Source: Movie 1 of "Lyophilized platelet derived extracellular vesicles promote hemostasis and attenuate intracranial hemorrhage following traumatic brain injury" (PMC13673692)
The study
The authors test freeze-dried vesicles made from human platelets (LPEVs) in cultured cells, mouse bleeding and brain injury models, and human blood. In one culture assay, human brain microvascular endothelial cells are grown to confluence in 96-well plates and imaged in an Incucyte SX3, with or without LPEVs and a thrombin challenge (2 U/mL), to measure gaps in the monolayer.

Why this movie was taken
It is one of three representative time-lapses for the gap assay (untreated; thrombin; thrombin plus LPEV). From the file order this should be the untreated monolayer, but no treatment label is printed, so this is not certain. Single panel, greyscale transmitted-light view with no fluorescent marker mentioned. The printed clock runs from 0 h to 2 h. The methods state an image every 20 min for 3 h, which does not match the about 31 distinct frames, so the frame interval is unsure. Scale bar 400 µm; field 0.85 x 0.68 mm.

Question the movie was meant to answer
How do the cells and the coverage of the monolayer behave over time in this condition?

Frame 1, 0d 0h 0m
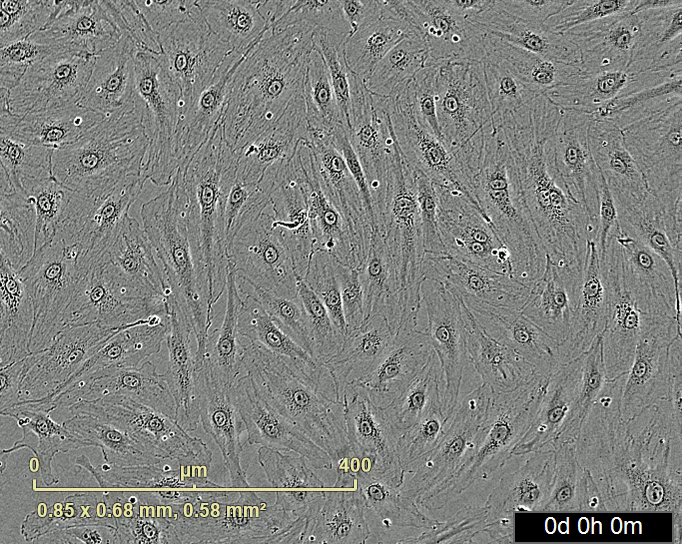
The cells are human brain microvascular endothelial cells, which line the small vessels of the brain and form its blood-brain barrier. Each flattens against its substrate and is tied to its neighbours by VE-cadherin adherens junctions and claudin-5 tight junctions. Coverage depends on the balance between this adhesion and actomyosin tension. In other endothelial work, thrombin raises calcium and activates RhoA/ROCK, permeability peaks within about 10 minutes and the sheet reseals over 1-2 hours (PMC4254100). The assay asks whether LPEVs limit that response; the paper's movie legend lists this sheet as the untreated one.

At time zero the sheet is nearly complete: its cells are thin, broad or spindle-shaped, locally aligned and partly overlapping. Their nuclei lie flat with clear nucleoli, ringed by granules that are probably vesicles and other organelles. Fine streaks along many cells may be actin bundles or membrane folds. Right of centre, three closely paired sets of nuclei suggest binucleate cells or recently divided daughters. A few cells have narrow, drawn-out processes, a shape expected of the trailing ends of crawling cells, and bare substrate remains beside a star-shaped cell near the lower left edge. Transmitted light shows coverage and shape, but not whether the junctions are sealed.

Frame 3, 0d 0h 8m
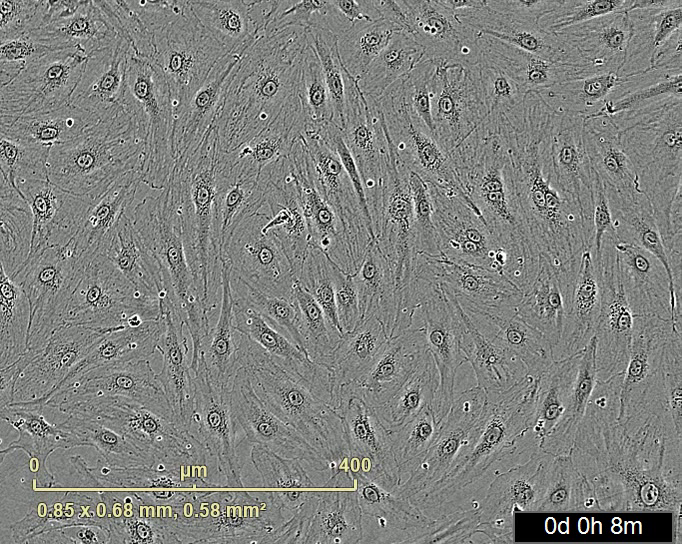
The endothelial sheet holds its coverage while individual cells remodel their edges. Over these 8 minutes most nuclei move only a micrometre or two relative to each other (the larger common shift is the field moving), and no new gap opens. A spindle cell at the lower right already moves faster, its nucleus advancing about 8 µm toward the lower left, roughly 1 µm/min. There is no sheet-wide contraction of the kind thrombin can trigger within minutes in other endothelial cultures, as expected of an untreated sheet.

The clearest change is in the long, narrow process on the left side of the sheet. Its dark tip draws back by 20-25 µm, 2-3 µm/min. A round phase-bright particle at its end is dragged about 14 µm with it and is then left behind, so the particle is probably adherent debris or a shed fragment rather than the tip itself. Probably the tip's adhesions released and actomyosin reeled in the slack. The sheet stays covered along its former path, suggesting that the process lay over neighbours rather than sealing a space. Near the centre, a phase-bright fold beside a granular cell bends and reorients, probably a ruffle or a lifted membrane edge, though a partly detached dying cell is possible.

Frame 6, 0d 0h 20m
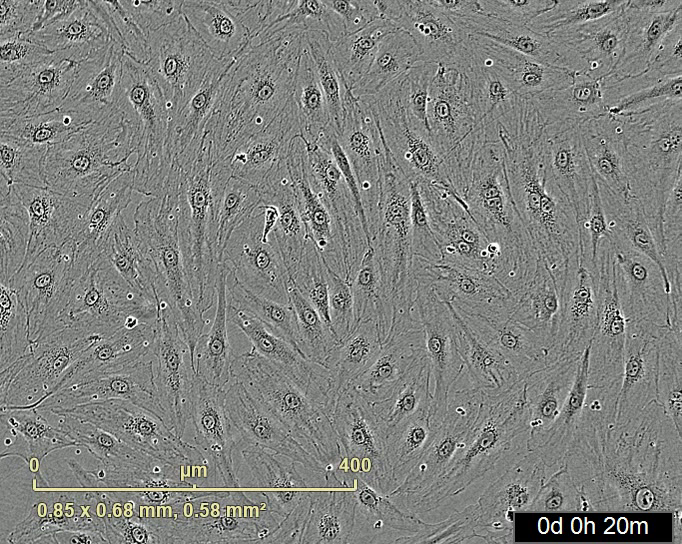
The sheet keeps its coverage through 20 minutes while cells pull in tails and shift edges at different times and places. No new gap is evident and the bare patch at the lower left persists, so this is not sheet-wide RhoA/ROCK contraction.

The long process on the left snaps back fastest between 8 and 12 minutes, at 4-5 µm/min, then slows; by 20 minutes its tip has withdrawn about 50 µm from its starting point and is a small ruffled knob. A fast recoil that slows fits a stretched tail losing its last adhesion. The lower-right spindle cell carries its nucleus another 13 µm, and its upper process darkens and thins behind it, so this process is probably a trailing tail.

The bright fold near the centre separates from the granular cell by 12 minutes, then shortens into a wedge with a rounded head and tapering tail, roughly 40-45 µm long. The granular cell stays flat, so the fold is probably a separate, loosely attached cell or cell remnant on the sheet; no blebbing burst identifies it as apoptotic. To its right, a small endothelial cell narrows and looks denser, probably drawing in its margins. Surrounding cells still cover these sites, so local retraction need not open a gap.

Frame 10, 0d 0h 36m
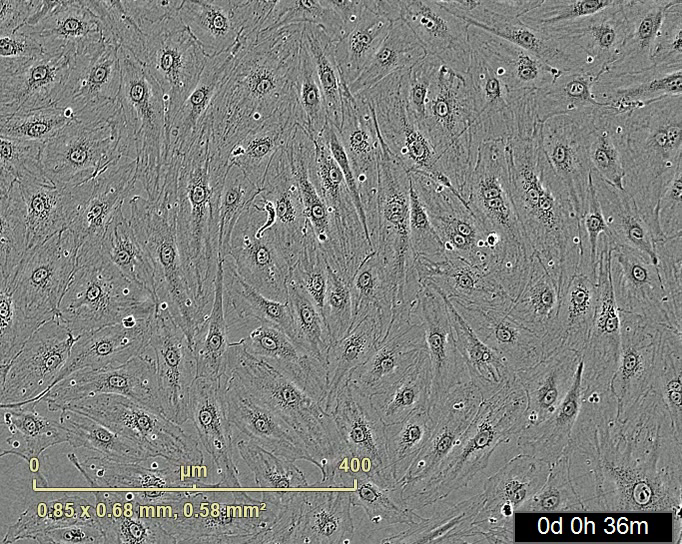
Cells within the endothelial sheet are crawling past one another while coverage holds almost everywhere. The spindle cell at the lower right is the clearest: its nucleus travels another 17 µm toward the lower left, about 1 µm/min, and draws level with a neighbour that was ahead of it at the start and now drifts the other way. Its upper process becomes a dark, blunt, shortening tail on the side away from its travel. Probably the adhesions of that tail release and actomyosin pulls it after the moving body, so the shortening is migration rather than rounding up. Movement is still scattered from cell to cell, unlike the strong synchronous contraction expected by now with thrombin.

Below and left of centre, a cell that at 28 minutes still reached a tall spindle neighbour with a thin process has pulled it back by 36, and its upper margin becomes phase-bright and ruffled. A smooth area begins to show between the two cells, either thinly covered or bare. The lower-left bare patch persists.

The bright body near the centre bends from a wedge into a thin S-shape but stays put, so it is probably still tethered. Such flexing fits a loosely attached cell or remnant, and it neither fragments nor re-spreads.

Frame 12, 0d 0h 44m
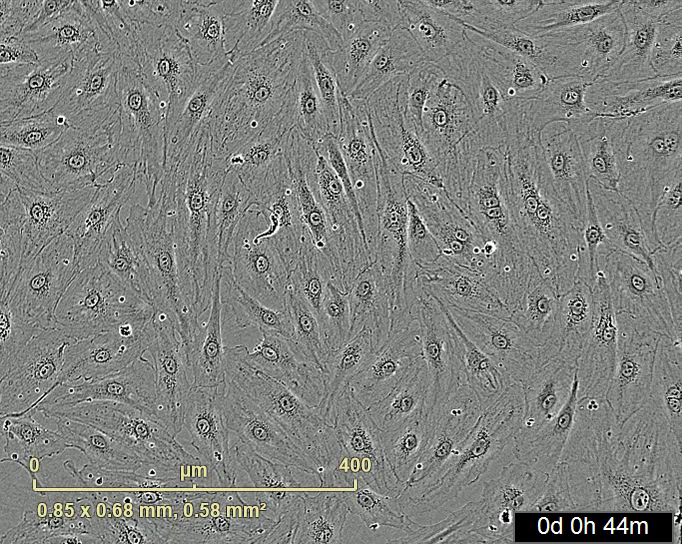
The endothelial sheet continues to remodel piecemeal, with no coordinated contraction by 44 minutes. Near the upper right, a cell pulls its process tip roughly 10 µm closer to its nucleus, probably by releasing a distal adhesion and shortening its actomyosin-rich cortex. Just below the centre, a small cell gathers its upper margin into a dark V, while a neighbour's dark edge fades, so tightening and relaxation occur side by side. The lower-right spindle cell keeps crawling and has now moved beyond the neighbour it drew level with.

Below and left of centre, the cell that withdrew its thin process gathers what remains into a short bright-edged tip, and the smooth patch beside it grows from about 500 to 900 µm². Both its lower and right borders are sharp cell edges, and it lacks the granular texture of the surrounding cells. It is probably a small gap opened by the withdrawal, though a very thin lamella could look the same in transmitted light.

The bright body straightens, and its upper end meets the granular cell again, while that cell looks narrower. This weakens my reading of a fully separate body: it may be still tethered to that cell, or merely overlapping it.

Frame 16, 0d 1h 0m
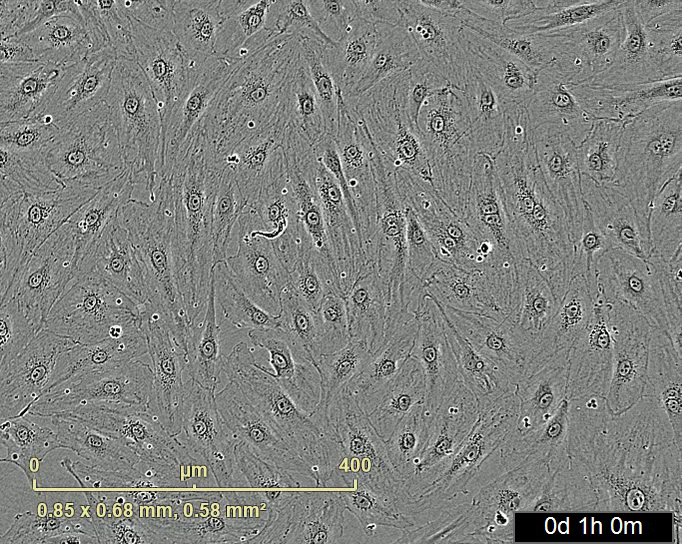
At one hour the untreated sheet is restless rather than still: cells move within it and edges open and close locally. Below and left of centre, the cell that withdrew its tail now translocates fastest, its nucleus moving about 18 µm away from the smooth patch in 16 minutes. It raises a thick, phase-bright margin at its rear by 56 minutes, which curls beside its nucleus by 60. This is probably membrane and cortex gathered from the retracted tail, released so that the cell body can move on. The patch it left reaches roughly 1000 µm² by 52 minutes, then shrinks to about 550 by 60 as thin neighbouring edges advance into it. Probably a small gap is being covered by lamellae; in other endothelial cultures, spontaneous gaps are closed by junctional lamellipodia (PMC7815704).

The lower-right spindle cell progressively shortens its dark upper tail as its nucleus goes on toward the lower left, while the dark margin of a long cell at the upper right fades, probably as it flattens. The bright body bends into a hook along the granular cell, whose nucleus becomes clearer. Their continued contact favours a tether, though overlap remains possible. Nothing resembles sheet-wide thrombin contraction.

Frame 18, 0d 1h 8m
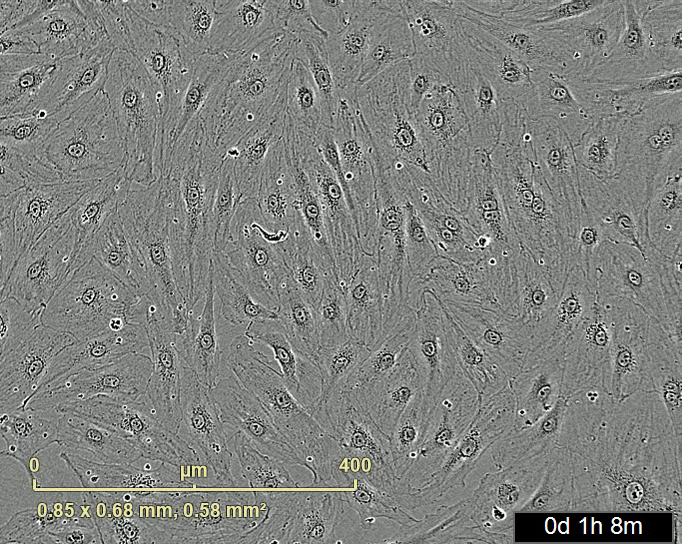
The endothelial sheet goes on trading tension between cells that are still moving. In the lower right, the spindle cell's tail stops shortening visibly and turns paler and broader, probably as the cell flattens, yet its nucleus still advances about 5 µm in 8 minutes, so it slows without stopping. Nearby, previously indistinct cell borders sharpen into thin dark lines, consistent with thickened or slightly lifted margins, while the surface beside them still looks covered.

At the upper left, a slender process draws in its phase-bright tip by roughly 10-15 µm, mostly within the first four minutes, as expected when a distal adhesion releases. Below and left of centre, the curled bright fold straightens into a sharp edge along the nucleus as its cell elongates and moves another 7 µm or so; this is probably the cell's contracted rear margin. The smooth patch it left holds near 550 µm², about half its largest size, with a neighbour's thin curved front along its lower border.

The bright body pulls away from the granular cell and shortens into a curved rod. This weakens the tether I favoured at one hour, so a separate, loosely attached cell or remnant is again more likely.

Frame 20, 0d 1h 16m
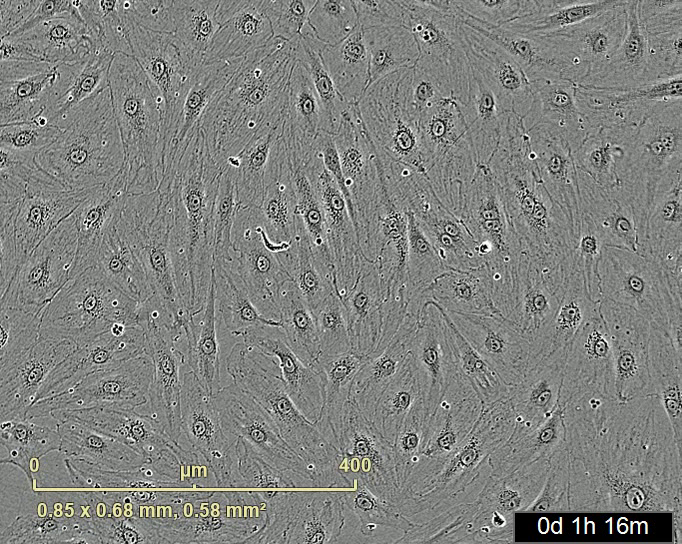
The endothelial sheet keeps redistributing tension, and a neighbour goes on covering the smooth patch below and left of centre. That neighbour's thin, smoothly rounded front lies farther into the space vacated by the moving cell, and the patch falls from about 570 to 400 µm² by 76 minutes, probably because a spreading lamella is resealing a small gap. The moving cell does not re-spread: its upper process becomes fainter but it remains elongated, with a sharp bright margin beside a nucleus that advances about 5 µm farther. Just above it, another cell draws one side into a dark, tapered process, clear by 76 minutes.

Release is evident elsewhere. Toward the right edge, a cell's dark pointed process fades and its nucleus looks rounder, mainly after 72 minutes, which fits relaxation. Above it, a neighbour raises a curled, phase-bright edge in the last four minutes, probably a new ruffle. Movement is slower overall, with the most active nuclei advancing about 6 µm. The lower-left bare area persists.

The bright body bends and tilts but stays put without fragmenting, so it remains probably a loosely attached cell or remnant.

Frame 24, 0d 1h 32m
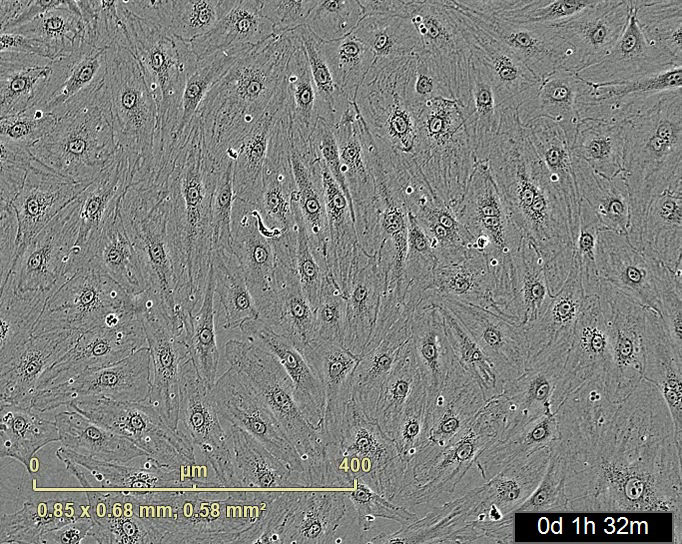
The endothelial sheet keeps rearranging without losing general coverage. Cells near the centre and right slide along their long axes in opposite directions: a granular cell right of centre moves about 10 µm toward the top of the sheet while another nearer the centre moves about 9 µm the other way. Below and left of centre, the smooth patch shrinks further, to about 230 µm², and fine cell texture returns over most of it, so the probable gap there is largely closed.

Near the right edge, the curled ruffle raised just before 76 minutes has flattened, so it was short-lived, as expected when protruding membrane fails to anchor and folds back. Just right of centre, a granular cell's dark curved margin fades, and the hooked tip of the spindle cell below it softens more gradually, probably as their edges thin and re-spread.

Tightening appears elsewhere. Below the centre, a cell becomes more triangular, with a dark pointed corner by 80 minutes that persists, probably where actomyosin pulls against a remaining adhesion. At the upper right, another cell narrows toward a tapered process with concave sides, again suggesting tension between anchored points.

The bright body bends back toward an S but neither fragments nor spreads, so its identity stays unresolved.

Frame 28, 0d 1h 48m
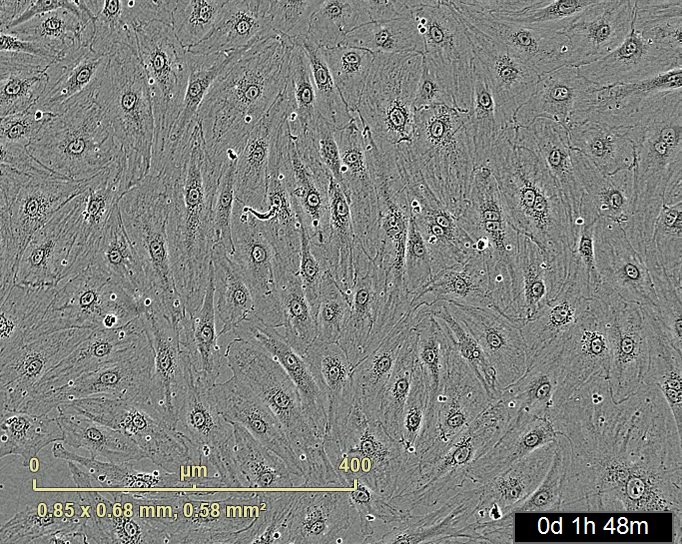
The endothelial sheet balances tightening against relaxation while its cells keep sliding past one another, the fastest nuclei covering 10-13 µm in these 16 minutes. Below the centre, the triangular cell's dark corner softens by 100 minutes, so the pull I inferred there was temporary. To its lower right, a cell narrows into a spindle with phase-bright margins, clearest from 104 minutes, probably as actomyosin draws in its sides and thickens it. Just right of centre, a granular cell extends a tapered process toward the middle of the sheet, visible from 96 minutes and sharper by 108. This could be new protrusion or retraction around a remaining anchor. At the upper right, a long cell's bright-edged process fades, consistent with flattening.

The bright body swings from upright to nearly horizontal between 100 and 104 minutes and again touches the granular cell beside it. Repeated contact keeps an intermittent tether possible, but overlap is not excluded.

At the lower left, a cell's forked process now reaches across to the opposite border of the bare bay, leaving less open substrate there than at the start. The bay is probably being narrowed by spreading cells, although the scale bar hides part of it. No clear new gap opens.

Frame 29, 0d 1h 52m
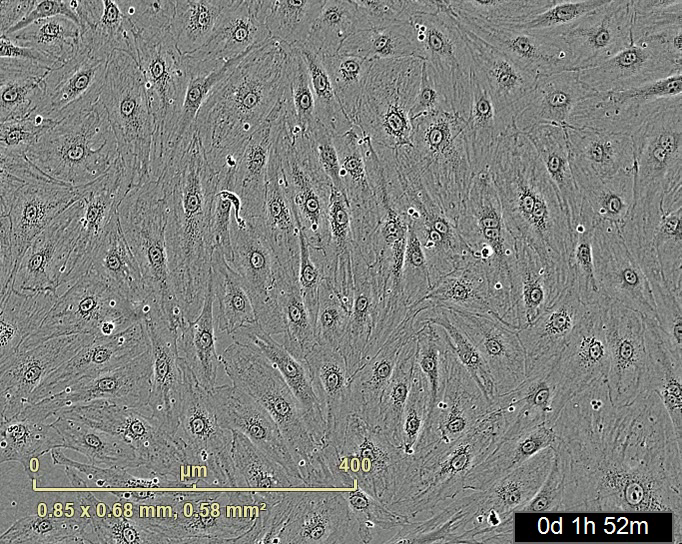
The endothelial sheet stays covered at 112 minutes while tension keeps shifting between neighbours. Below and right of the centre, a spindle cell's lower process becomes longer and darker beside a phase-bright edge, probably as its sides draw in and the cell thickens. Above it, the granular cell's tapered process remains and its edges sharpen. At the upper right, a cell that is moving inward keeps only a thin dark line where its pointed upper process was, probably the last of a withdrawing tail. Farther down the right side, a border between cells sharpens into a dark, spindle-like line, probably a thickened or lifted margin. Several edges are tightening at once, but nuclei shift by less than 4 µm and no clear new gap opens, unlike sheet-wide thrombin contraction.

The bright body leaves the granular cell and now hooks over the narrow cell on its other side. One end stays near the same spot while the other swings across, so it is probably anchored there and moved passively. This weakens a tether to the granular cell.

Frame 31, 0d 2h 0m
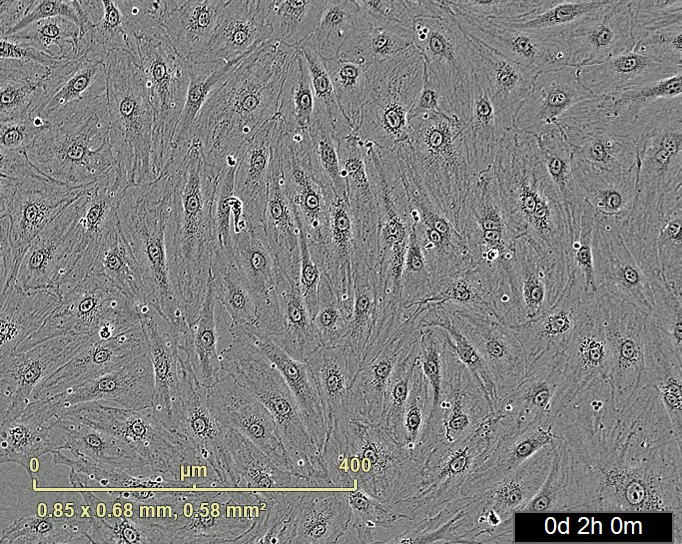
The endothelial sheet reaches two hours still covered, with cells moving inside it and no synchronous contraction. The granular cell just right of centre changes most: its tapered process becomes longer-looking, darker and better defined by 120 minutes, probably because actomyosin draws in its flanks around a remaining anchor, though new protrusion is possible. Surfaces beside it still look covered. Relaxation accompanies this: the upper-right cell's remaining tail line fades within four minutes, and one spindle cell below and right of centre loses its dark lower tip, while the spindle cell above it keeps a dark process and the dark border on the right side persists.

The bright body stays hooked at 116 minutes, then folds into a compact curl beside the narrow cell, which still fits a locally anchored cell or remnant of unknown identity.

Since time zero, nearly half of the tracked nuclei have moved more than 20 µm relative to the sheet as a whole, and the lower-right spindle cell has moved about 90 µm. Coverage has therefore been kept by cells that rearrange, not by cells that stay in place. This fits the untreated label, though junctional sealing is not shown.

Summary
Brain microvascular endothelial cells cover a surface by spreading thinly and holding their neighbours at junctions, while actomyosin pulls inward. Here coverage is largely kept for two hours by cells that move. At 0 min the sheet is nearly complete, with bare substrate at the lower left. Of 57 nuclei followed after removing the shared field shift, 25 move more than 20 µm by 120 minutes; movement is greatest in the centre and right.

A long process on the left withdraws its tip by 20-25 µm within 8 minutes and about 50 µm by 20. A lower-right spindle cell crawls about 90 µm, passing a neighbour around 36 minutes and shortening its dark tail behind it. Below and left of centre, a cell withdraws its tail between 28 and 36 minutes, and its nucleus jumps about 18 µm between 44 and 60. A smooth patch opens behind it, reaches roughly 1000 µm² at 44-52 minutes and is mostly covered by a neighbour's edge by 92; it is probably a small, transient gap.

These changes are scattered and often reversible, probably through local adhesion release and myosin tension. A loosely attached bright body flexes throughout.

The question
In this condition the cells keep the monolayer covered while migrating within it and remodelling individual edges. The frames at 0, 36, 52, 92 and 120 minutes show this: one probable gap opens and largely closes, the lower-left bare bay narrows, and no cell-wide rounding spreads through the sheet.

The movie answers the question clearly for visible coverage and shape. The legend lists it as untreated, and the companion movies support this: in the thrombin movie cells shrink and round from about 12 minutes, and smooth open area rises from about 38 to 54% by 40-48 minutes, then falls to about 48%; with LPEV added it goes from about 16 to 19% by 68-76 minutes and back to 17%. Those fields started much less covered, especially the thrombin one, so one movie each cannot measure the LPEV effect. None shows junctional sealing.

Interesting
First, cells near the centre and right slide along their long axes in opposite directions, some by 45-70 µm, while many on the left barely move. Endothelial sheets on grooved substrates form antiparallel streams with frequent neighbour exchange (PMC9120158); local alignment may do something similar here. Confidence is high for the movement and low for the cause. Longer tracking on flat and patterned substrates would test it.

Second, the transient patch suggests that gap area in an untreated well includes gaps left by migrating cells, closed by neighbours' lamellae as described for junctional lamellipodia (PMC7815704). Confidence is moderate, because a very thin lamella can look bare. A membrane label and VE-cadherin imaging would test it.

Third, three closely paired sets of nuclei right of centre persist from 0 to 120 minutes. Each pair keeps its 13-18 µm spacing, and two pairs travel 35-45 µm together, so these are probably binucleate cells. This could reflect failed cytokinesis or culture ageing. Confidence is moderate to high for binucleation and low for the cause. DNA and VE-cadherin staining, with a senescence marker across passages, would test it.

